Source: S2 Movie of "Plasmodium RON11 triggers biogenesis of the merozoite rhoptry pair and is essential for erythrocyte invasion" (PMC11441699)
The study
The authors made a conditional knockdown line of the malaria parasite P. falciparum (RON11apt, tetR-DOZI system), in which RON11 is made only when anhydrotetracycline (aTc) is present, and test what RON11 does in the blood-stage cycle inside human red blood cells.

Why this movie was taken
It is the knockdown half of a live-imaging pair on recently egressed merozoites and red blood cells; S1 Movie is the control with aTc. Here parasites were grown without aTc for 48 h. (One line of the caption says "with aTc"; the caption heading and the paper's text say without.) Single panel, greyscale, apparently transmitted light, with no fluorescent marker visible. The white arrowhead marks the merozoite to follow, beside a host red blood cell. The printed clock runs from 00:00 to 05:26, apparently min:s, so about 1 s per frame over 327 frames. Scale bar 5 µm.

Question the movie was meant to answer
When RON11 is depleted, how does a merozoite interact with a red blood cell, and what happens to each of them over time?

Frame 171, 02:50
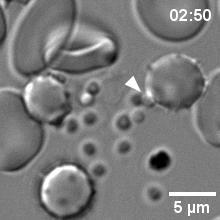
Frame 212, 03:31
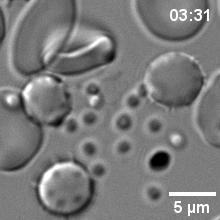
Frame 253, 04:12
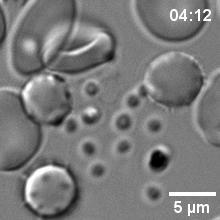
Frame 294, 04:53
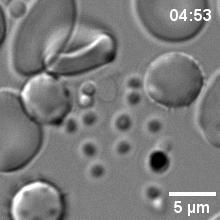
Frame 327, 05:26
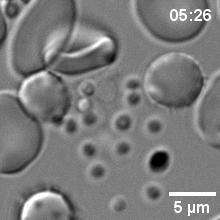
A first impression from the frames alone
A refractile spot stays at the contact after the merozoite has swung away. Frames: a pale spot sits just inside the rim at the contact from about 02:29. It dims around 03:15-03:43, when the marked parasite has pivoted onto that stretch of rim, reappears by 03:52, and remains to 05:26 although the parasite has been clear of the host since about 04:15. Inference: it could be a membrane pit or fold, a retained second merozoite, or membranous material discharged by rhoptries into a host that was never entered. A lasting mark from failed entry would place the RON11 defect after secretion, which the notes leave open.

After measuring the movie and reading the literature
Pale spot left where a parasite let go
In one red blood cell, after a malaria parasite that failed to enter swings away, a pale rocking mark remains just inside the cell edge; a second clinging parasite or a fold of the cell's own membrane explains it at least as well as anything injected, and the movie cannot say which.

The tests that would name this object (DNA or lipid stain, focal stack) cannot be run on these frames. One cell and one release are all there is.

When RON11 is missing, merozoites grip red cells, make them crenate and do not enter. The question is whether one left something behind.

What is seen. A bright highlight stands on the rim beside the marked merozoite from frames 132-134. That merozoite comes free at frames 254-255, and a pale patch just inside the rim remains to the last frame. So the core observation holds in 1 of 1 cells. It is not one unchanging spot: at 156-200 the signal is on the rim with nothing deeper, and the deeper patch that persists appears from about frame 201. That they are the same object is inferred.

The late patch is not noise or a static highlight. It holds position to about half a pixel but rocks, with amplitude 7.2 against 9.6 and 10.1 for two stuck merozoites and 2.3-3.1 for four rim sites of the same host.

What it is remains untested. Two merozoites lay over this part of the host before it crenated. One appears to slide off by frame 187. The other sat almost where the late patch sits and was not seen to leave, but it was lost to tracking after about frame 104 and nothing stands out at the site at 117-200. A retained second merozoite is put at about 44%.

A fold or bump of the host membrane is nearly as likely, about 42%. Folds are visible at the contact around frames 116-133. In the control, two pale spots appear inside the host in one step at crenation, away from the entry site, and they rock at least as strongly. Apparent size, first taken as support for a parasite, does not discriminate. A persistent pale spot is thus not specific to failed entry or RON11 loss. Injected rhoptry material has no positive support here (about 6% with any vesicle).

The paper does not describe the spot in the passages read, and Fig 3A stops at 02:05. It already reports what the spot was meant to suggest: RAP1 is secreted as often without RON11, and 33 of 44 contacts cause echinocytosis. The nearest known case is merozoites that embed, trigger echinocytosis and never become rings when AMA1-RON2 is blocked.

Verdict: a real feature in one cell, differently composed from the description, most likely ordinary.

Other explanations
1. Host membrane bump, fold or dimple from crenation or the contact, about 42%. For: folds visible at the contact at frames 116-133; 2 comparable spots in the 1 control host, appearing at crenation in one frame step with no arriving merozoite seen; the deeper part emerges as the marked merozoite pivots. Against: moves 2-3 times more than four rim/spicule sites of the same host. The control spots could themselves be merozoites, which is not excluded. 
2. Unrelated merozoite out of focus above or below the host, about 7%. For: such bodies cross this host (frames 136-187). Against: steady within about 0.55 px for 70 s. 
3. Membranous rhoptry material or vesicle inside the host, about 6%. For: echinocytosis, and RAP1 enters hosts without RON11 (Fig 3F). Against: no positive support in one-plane DIC; similar spots in the control host at places with no failed contact seen. 
4. Compression or white-arrowhead artefact, about 1%: arrowhead gone after about frame 190, spot remains.

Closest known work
Nearest: PMC4344246 (opened): merozoites with AMA1-RON2 blocked appear to embed in the surface, never form rings, and the host echinocytes; it cites rhoptry whorls inside hosts when cytochalasin D blocks entry. Same kind of failed entry; inhibitor rather than knockdown. What is left as new is only that, in 1 cell, a pale mark stays after the marked merozoite lets go, with identity unknown. 
PMC11441699 (source, opened): same contacts, echinocytosis and RAP1 secretion; no mark after release described. 
PMC8206130 (opened): 4D imaging of blocked invasion with echinocytosis, and merozoites ejected from cholesterol-depleted cells; no residual spot in the passages read. 
PMC8184214 (opened): entry fails after rhoptry discharge without host CD55. 
Other hits seen as search openings only.

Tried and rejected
Merozoite-like disc size as evidence: withdrawn; it depends on the aperture and rim sites overlap with merozoites; earlier size estimates merged with the rim. Lobe anticorrelation as a merozoite-specific test: rejected, rim sites and S1 spots show it. Static rim highlight moving only with host jitter: rejected; residual 5-8 times background against 1.6-3.5 at limb and spicule sites, though one spicule site (top right) reaches a local maximum of 11.6, near the spot's 12.1-14.6. Tether to the released merozoite after frame 257: brightness correlations 0.03, -0.31, 0.06, none shown. Tracking the ring merozoite to the late spot: failed after about frame 104. S1 splice at 72-73: background unchanged while host difference rises to 10.2 from about 5-7, so probably real host movement. Host circle fit is approximate and used only for the kymograph.

